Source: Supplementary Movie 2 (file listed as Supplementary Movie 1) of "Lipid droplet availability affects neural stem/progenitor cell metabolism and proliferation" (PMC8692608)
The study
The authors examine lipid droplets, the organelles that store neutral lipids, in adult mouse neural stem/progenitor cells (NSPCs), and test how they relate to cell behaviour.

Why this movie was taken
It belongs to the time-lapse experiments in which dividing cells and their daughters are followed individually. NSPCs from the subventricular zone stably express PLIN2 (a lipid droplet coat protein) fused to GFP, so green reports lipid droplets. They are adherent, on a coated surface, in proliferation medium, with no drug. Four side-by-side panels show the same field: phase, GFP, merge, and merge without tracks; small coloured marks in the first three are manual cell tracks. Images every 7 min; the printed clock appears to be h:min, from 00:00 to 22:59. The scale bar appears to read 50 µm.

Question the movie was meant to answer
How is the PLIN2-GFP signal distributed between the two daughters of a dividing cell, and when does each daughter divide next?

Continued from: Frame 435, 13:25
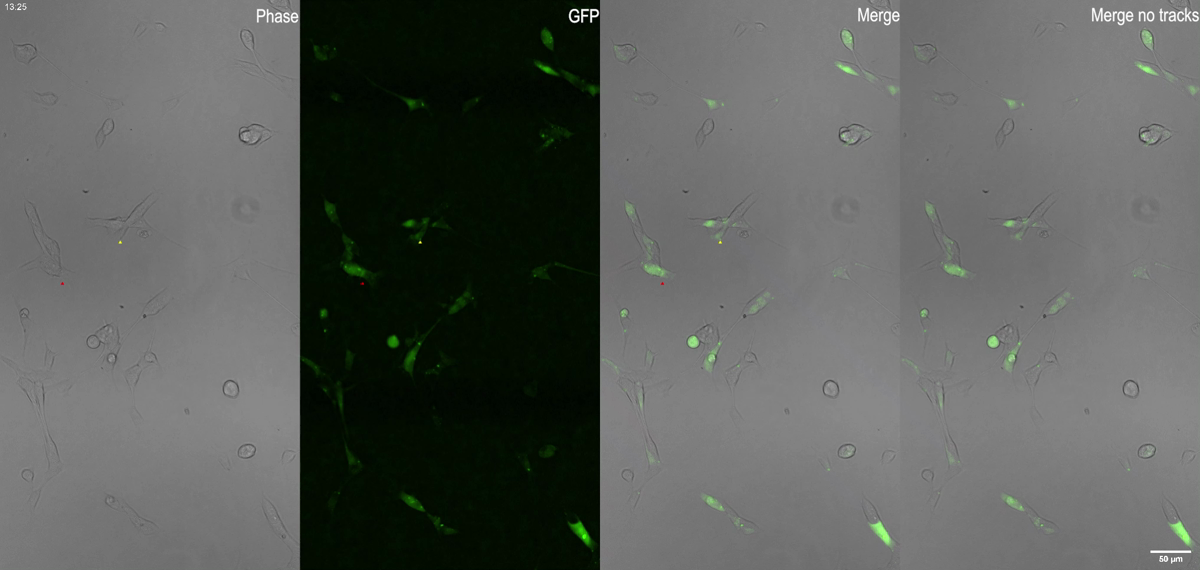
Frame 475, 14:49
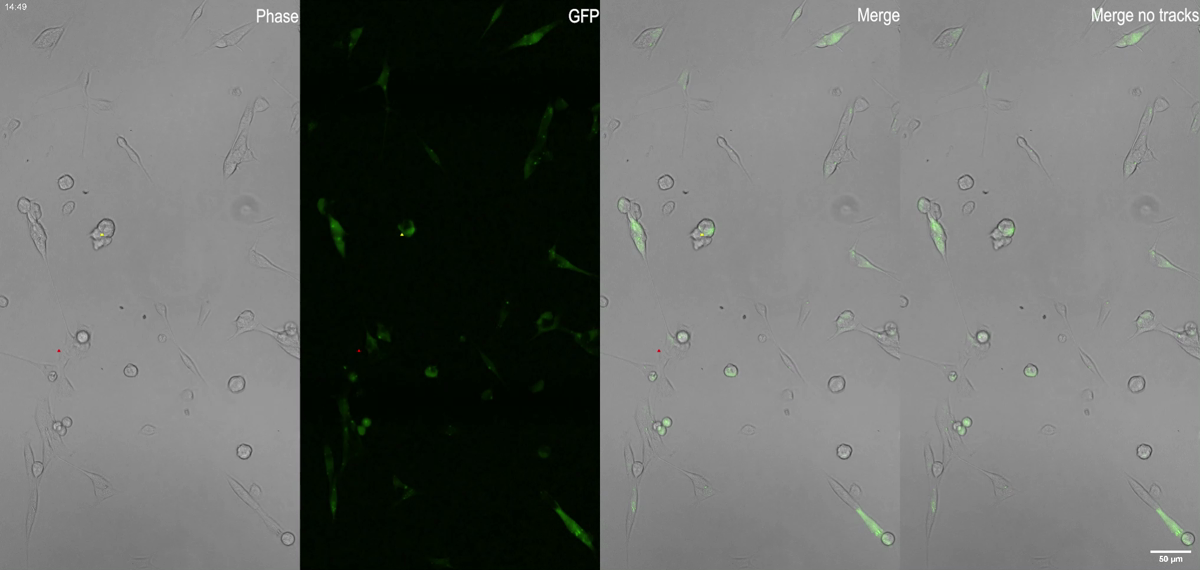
Neither sister has clearly divided, though the one that had stayed near its neighbours, the smaller-share daughter, comes closest to looking as if it had. It is compact and round by 14:07 and holds PLIN2-GFP in two opposed caps at 14:21. By 14:35 these have become one crescent around a clear region, and at 14:49 it is lumpy, with signal mainly on one side. Shifting cytoplasm from vigorous blebbing explains this better than cleavage, but mitosis, an attached neighbour or early cell damage remain possible. The roaming, larger-share sister instead stretches into a long chain with its neighbours by 14:35. The chain then parts: a bright spindle-shaped body shortens upward while the track continues down to thin, dim cells, leaving the sisters about 150 µm apart. Dimmer signal at 14:49 affects the whole field, so it does not show lipid loss.

The smooth sphere below probably was mitotic: by 13:32 it has pinched into two bodies joined by a narrow neck, together carrying about the signal of the sphere. They close up at 13:39 and share one triangular outline by 13:46, as re-adhering sisters might. Lower down, a round labelled sphere at 14:35-14:42 is two nearly equal touching bodies at 14:49, each about half its area, so it too probably divided.

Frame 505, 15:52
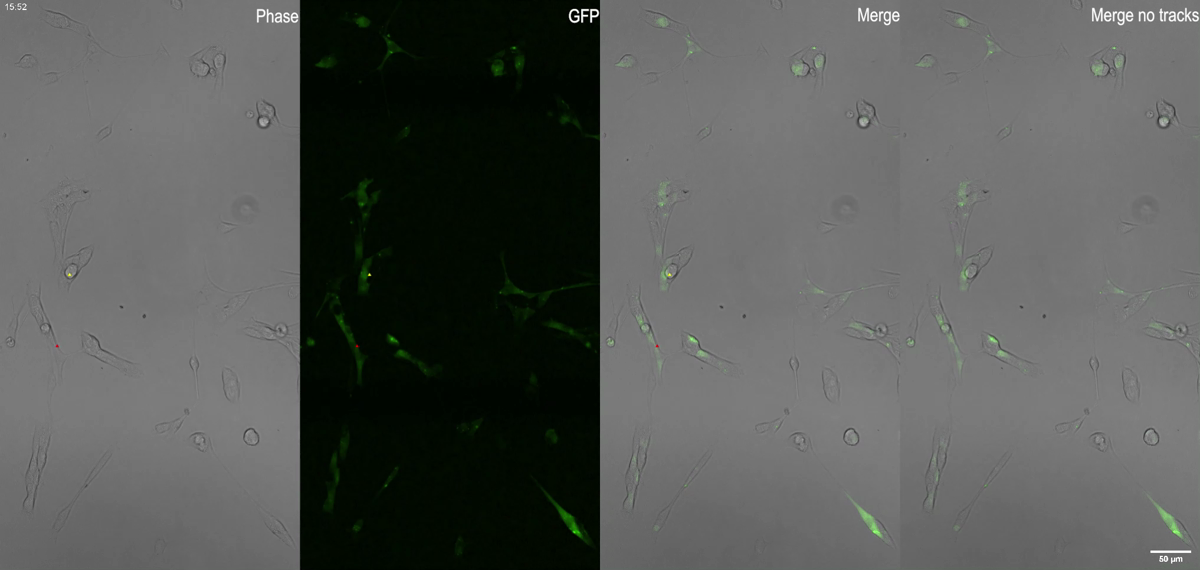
Neither sister has divided by 15:52, and the smaller-share one's lumpy rounding now looks like blebbing contraction rather than mitosis or damage. It stays a single body, its PLIN2-GFP forming a ring at 15:03 and a crescent at 15:10, then spreads into a spindle by 15:17 and is fully drawn out by 15:31. The clear region closes as cytoplasm redistributes, with no need for lipid turnover. Having regained adhesion, the cell migrates about 60 µm toward its sister, mainly after 15:31, joining a chain of neighbours and narrowing the gap to roughly 90 µm.

The larger-share, formerly roaming sister remains spread and becomes long and slender among overlapping cells, so its droplet share cannot be read by eye. The labelled round neighbour finally flattens after 15:17, lining up with adjacent bodies.

The small touching bodies lower down share one oval outline by 15:03 and lengthen by 15:10. Newborn sisters re-adhering on top of one another could look like this, as could a single cell that had only blebbed; their near-equal halves at 14:49 favour division.

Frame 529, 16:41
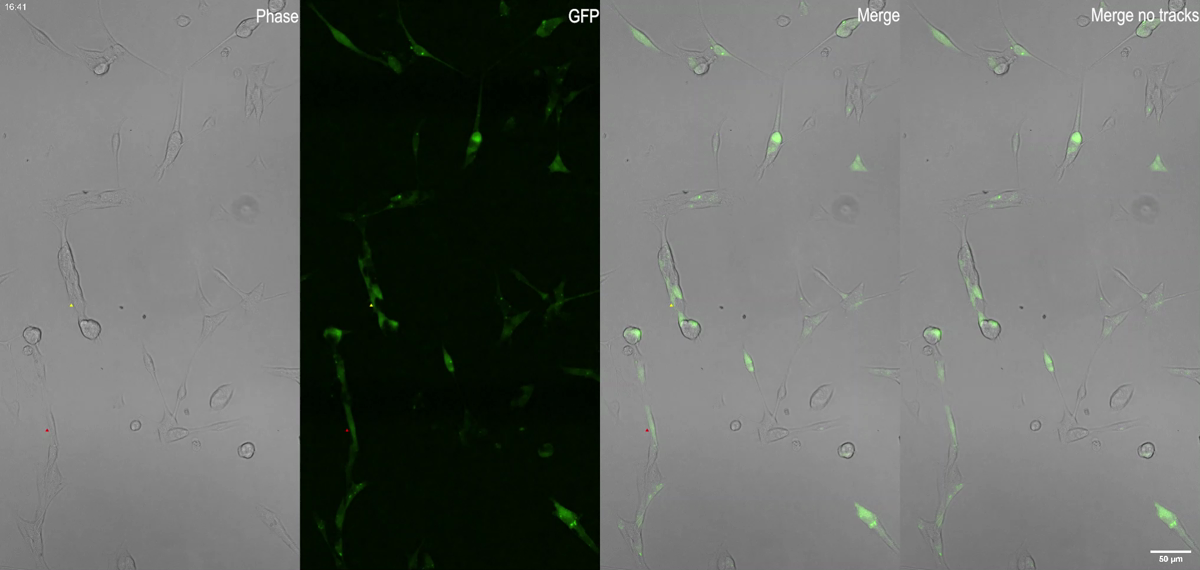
Neither sister has divided by 16:41, and they move apart again, their separation growing from about 90 to 150 µm. The slender lower sister causes most of this, its track advancing some 65 µm by 16:06 and more slowly afterwards. With overlapping cells around it, part of this fast step may be a shift along one long body rather than whole-cell travel.

The upper sister's track lies at a rounded body with a PLIN2-GFP crescent until 16:13. By 16:27 that body is drawn out and the signal lies along it, once more fitting re-spreading rather than mitosis. It then advances about 30 µm, and a rounding neighbour meets its tip. Another labelled cell rounds into a crescent above the lower sister, so this contraction is common here.

Near the top, a labelled cell leaves its cluster at about 2 µm/min, stretching a trailing process while PLIN2-GFP stays in its cell body. Nearby, a small round cell looks two-lobed at 16:13, then spread cells occupy its place; this could be division or blebbing.

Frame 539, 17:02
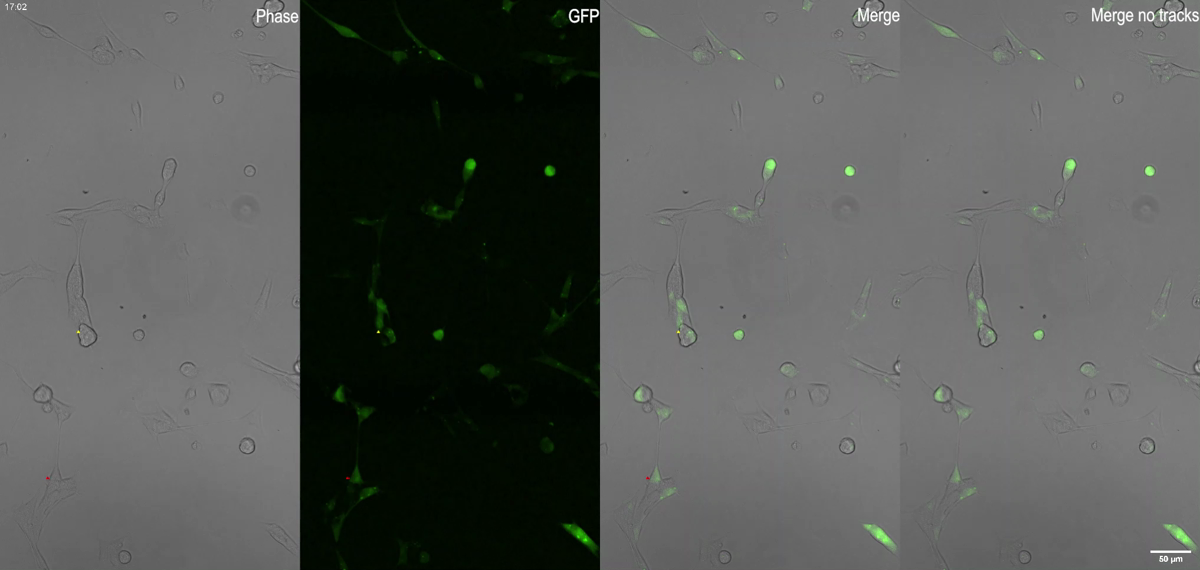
Neither sister has divided by 17:02, and they separate further, from about 150 to 180 µm. The lower sister advances some 55 µm, and the long body beneath its track resolves into at least two cells, joined by a thinning process by 16:55. This supports my suspicion that overlapping cells exaggerated its earlier steps. With both bodies spread and no furrow visible, the strand is again probably a stretched contact. A crescent-bearing round neighbour follows about 70 µm, so rounded cells can travel quickly. The upper sister's track moves about 30 µm to the chain's rounded tip, where PLIN2-GFP surrounds a clear region; overlap leaves ownership uncertain.

Two labelled neighbours become smooth, evenly labelled spheres, one by 16:55, the other by 17:02. Lacking crescents, they resemble the earlier sphere that probably divided, making them mitotic candidates; their brightness partly reflects added thickness.

The migrant near the top withdraws its trailing process, concentrating signal at its rear while its front reaches a neighbour.

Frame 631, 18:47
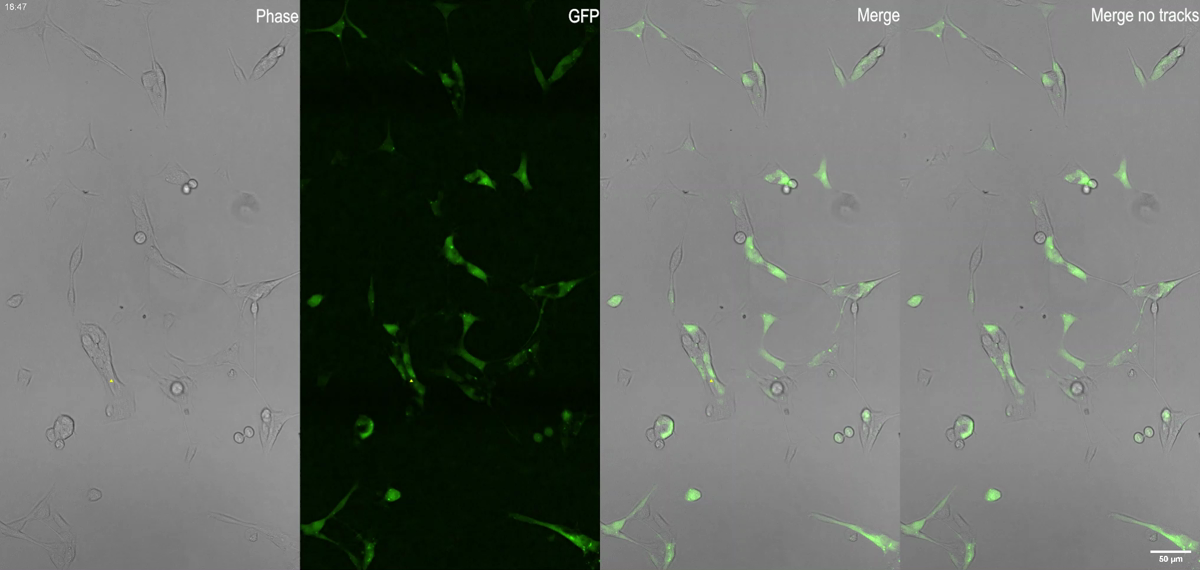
The daughter that inherited the larger PLIN2-GFP share divides first, and its mitosis is visible. It is spread and stretched along a neighbour until 17:44, rounds at one end at 17:51, is a smooth, evenly labelled sphere at 17:58, and is two small touching cells at 18:05, when the label marks its division. Rounding to cleavage therefore takes about 15 minutes here, much faster and cleaner than the earlier crescent-bearing contractions. The two new cells stay round at 18:12 and carry similar signal, so each inherits some of the reporter. Since this sister was born around the movie's start, its cycle lasted about 18 hours. More stored lipid could supply fuel or membrane for growth, but one pair cannot separate that from chance or cell size.

The smaller-share sister is still tracked as one cell at 18:47, stretched in its cluster. Beside it, a single round body at 17:23 is two smaller ones at 17:30, probably a neighbour's newborn daughters; they soon spread.

Both smooth spheres at 17:02 apparently re-spread as single cells, so smoothness and even label alone are not strong signs of mitosis; prompt cleavage is.

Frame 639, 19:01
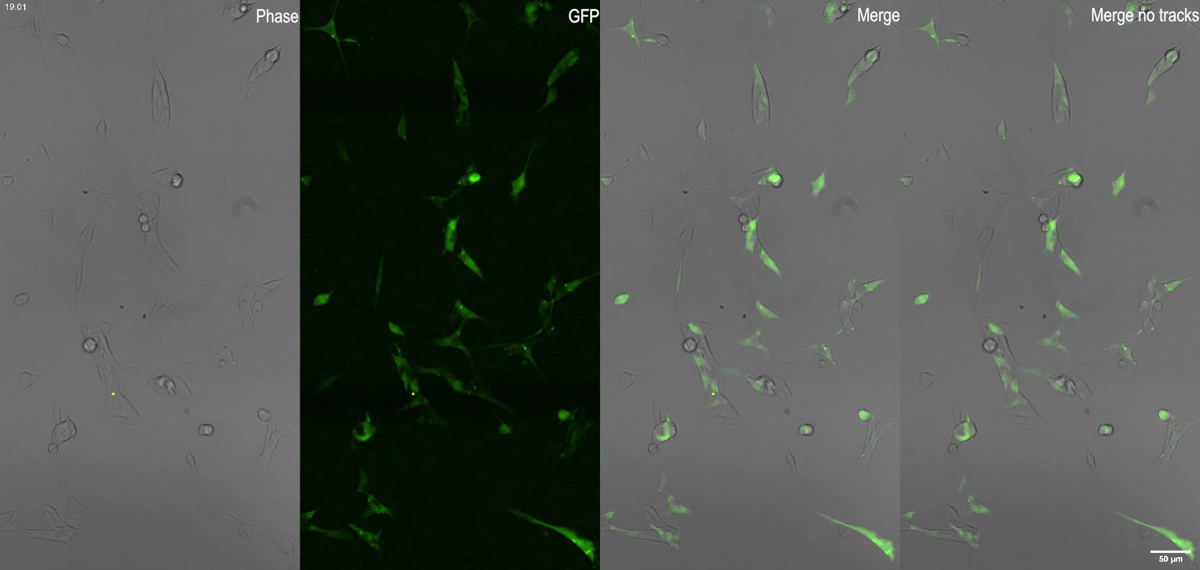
The smaller-share sister has not visibly divided by 19:01, about an hour after the 18:05 division marked for its sibling. Its track advances about 15 µm and stays within a spread, overlapping group. A nearly unlabelled neighbour rounds at the top of that group, so this should not be read as the tracked cell entering mitosis.

Contraction and spreading continue around it. A labelled cell higher up compacts from a perforated, spread shape into a bright round body, as expected when existing PLIN2-GFP cytoplasm thickens. The nearby crescent cell instead puts out pointed protrusions, apparently starting to re-adhere. In the central network, two joined cells become more branched, and small puncta, probably droplets, lie in neighbouring bodies and thin processes.

A round, nearly unlabelled cell looks two-lobed at 19:01, either cleaving or blebbing. Conversely, two small labelled bodies shift some 40 µm and come to look like one, probably through overlap.

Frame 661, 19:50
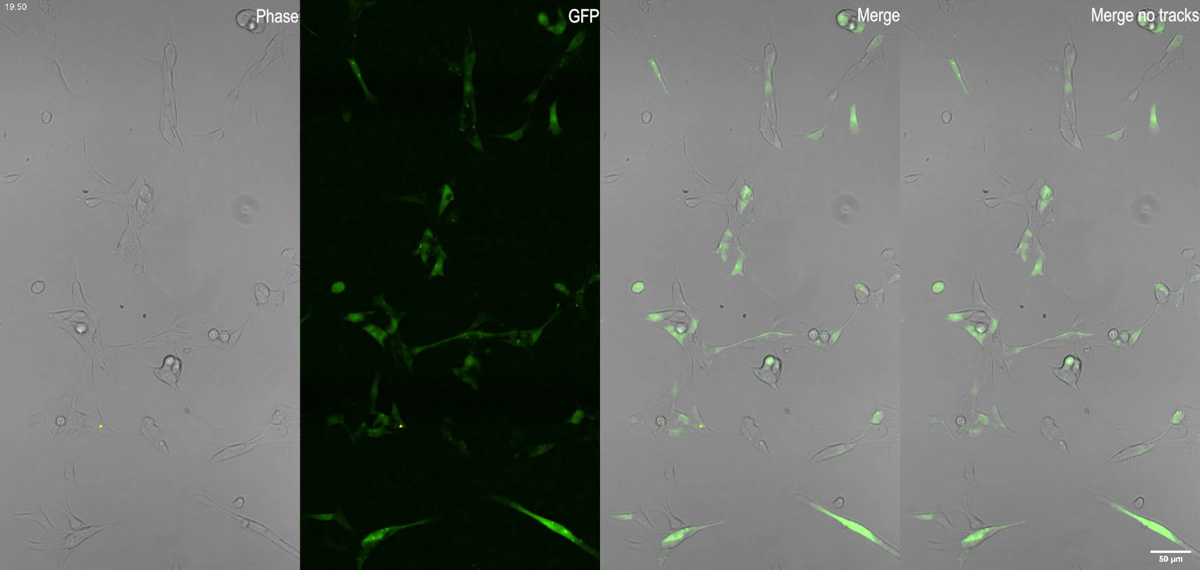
The smaller-share sister still has not visibly divided by 19:50, about 1 h 45 min after its sibling's marked division. Its track advances roughly 40 µm away from its former group. The long labelled body whose tip it marked separates by 19:29 into an upper cell and a lower one joined by a thin process, so the tracked cell was probably one of two overlapping migrants. With no rounding or furrow seen, this looks like a stretched contact, not cytokinesis. It then meets the crescent-bearing neighbour, which flattens by 19:15, re-forms its crescent at 19:29 and spreads again, so its adhesion is unstable. Overlap there leaves the sister's droplet share unreadable.

In the central network, a spindle-shaped cell lengthens along a thin process to reach the cells opposite, carrying PLIN2-GFP puncta, probably droplets. Below it, an elongated cell withdraws its tail and compacts into a lobed body with displaced signal by 19:36, probably a blebbing contraction. The two-lobed unlabelled cell re-spreads by 19:15, leaving division unresolved.

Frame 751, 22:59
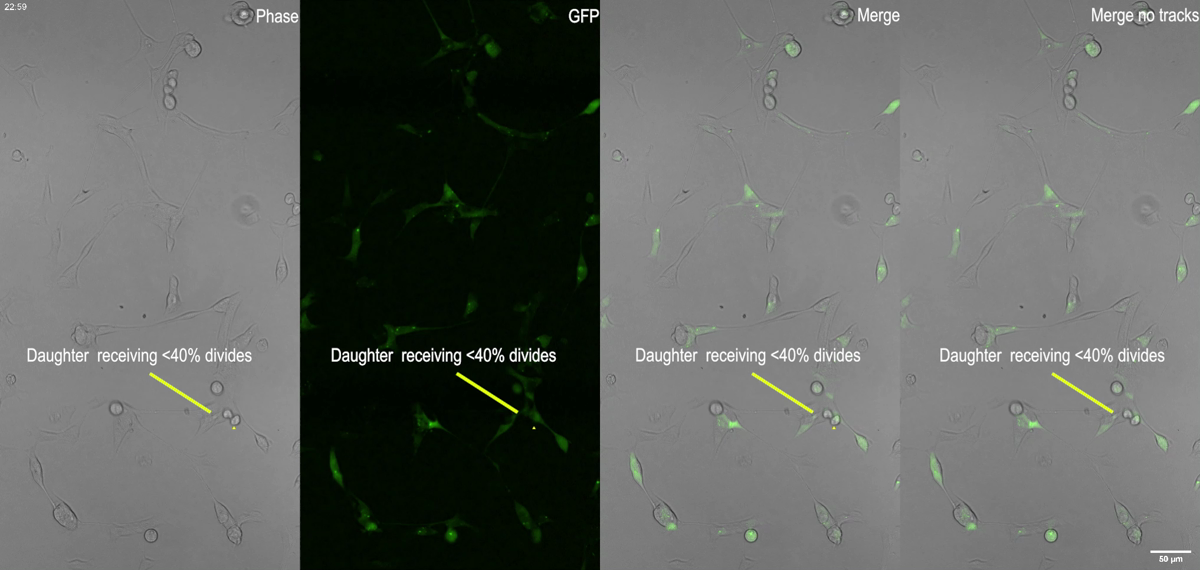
The daughter that inherited the smaller PLIN2-GFP share now divides, marked at 22:59, nearly five hours after its sibling at 18:05. Its track lies in a spread, overlapping group until 22:31; a cell there then rounds by 22:38, is a smooth sphere at 22:52, and is two small touching bodies at 22:59. Rounding to cleavage takes about 20 minutes, similar to its sibling, so the difference between the sisters lies in interphase rather than in mitosis. Counting from a birth near the start, its cycle lasted about 23 hours against 18. It kept migrating until shortly before dividing, ending roughly 160 µm from where it was at 19:50 and passing a bright spindle-shaped neighbour.

The order fits a larger droplet inheritance supporting faster growth, perhaps through fatty acid oxidation, which sustains proliferation of these cells in other work [PMC4478223], or membrane supply. One pair cannot establish this: cell size, other unequally inherited contents, local contacts or chance could also set the difference, and signal was often unreadable between divisions. The mitotic sphere and the new pair look only weakly labelled, but they overlap brighter spread neighbours and fall within a dim part of the field, so neither the pair's own partition nor droplet consumption can be judged.

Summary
NSPCs store fatty acids in lipid droplets coated by PLIN2. Droplets have no known segregation machinery, so sisters can inherit unequal shares simply by where droplets lie at cleavage. At 00:00 the tracked sisters are small, round and touching, as expected of newborn cells, and the authors' label already gives one >60% and the other <40% of the PLIN2-GFP signal. They re-spread by 00:35. Both then spend hours in interphase: they separate between 05:15 and 07:00, migrate, make transient contacts with neighbours, and alternate between rounding and spreading without dividing. Signal brightens and forms crescents in contracted cells, then dims and evens out on spreading, which fits thickness and cytoplasm displacement better than lipid turnover. The >60% daughter rounds at 17:51 and is two cells at 18:05; the <40% daughter rounds at 22:38 and is two cells at 22:59. Adult subventricular NSPCs oxidise fatty acids, and blocking this lowers their proliferation [PMC4478223], so a growth advantage from droplet lipid is plausible, but this movie does not test that cause.

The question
The movie answers this partly. The split is >60% to <40%, but this comes from the authors' label, shown at 00:00. In the displayed images the sisters look nearly equal, with roughly 52-57% of their joint signal in the larger-share cell, and the division that produced them is not shown. Timing is clear: the larger-share daughter divides by 18:05 and the smaller-share daughter by 22:59, each seen to round into a smooth sphere and become two small, touching bodies within about 15-20 minutes. If both were born shortly before 00:00, their cycles last about 18 and 23 hours; a slightly earlier birth would lengthen both equally and leave the nearly five-hour gap, which lies in interphase, unchanged. One pair cannot show that droplet share sets timing.

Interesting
1. Interphase cells repeatedly round and re-spread, with PLIN2-GFP in a crescent around a clear region (the smaller-share sister at 07:49 and again from 14:07 to 15:10). This could be blebbing, a vacuole or a displaced nucleus. I am confident it is reversible and not mitotic: both sisters' real divisions went from a smooth sphere to two cells within minutes. I am unsure of its cause. Membrane, nuclear and actin markers, with myosin inhibition, would test it.

2. Much of the signal is diffuse, with few puncta, so the measured split may partly reflect cytoplasmic volume or unbound reporter rather than droplets. When a neighbour divides at 05:01, diffuse signal looks similar in both bodies but the brightest punctum is in only one. I am moderately confident. Droplet dye plus a free cytosolic fluorescent protein, measured in three dimensions through division, would separate these.

3. The sisters meet different neighbours, often through thin processes (17:02). Local contact might influence cycle length independently of droplets. The contacts are visible, but some are overlaps and any effect on the cycle is a guess. Isolating sisters on micropatterns, with a cell-cycle reporter across many pairs, would test it.

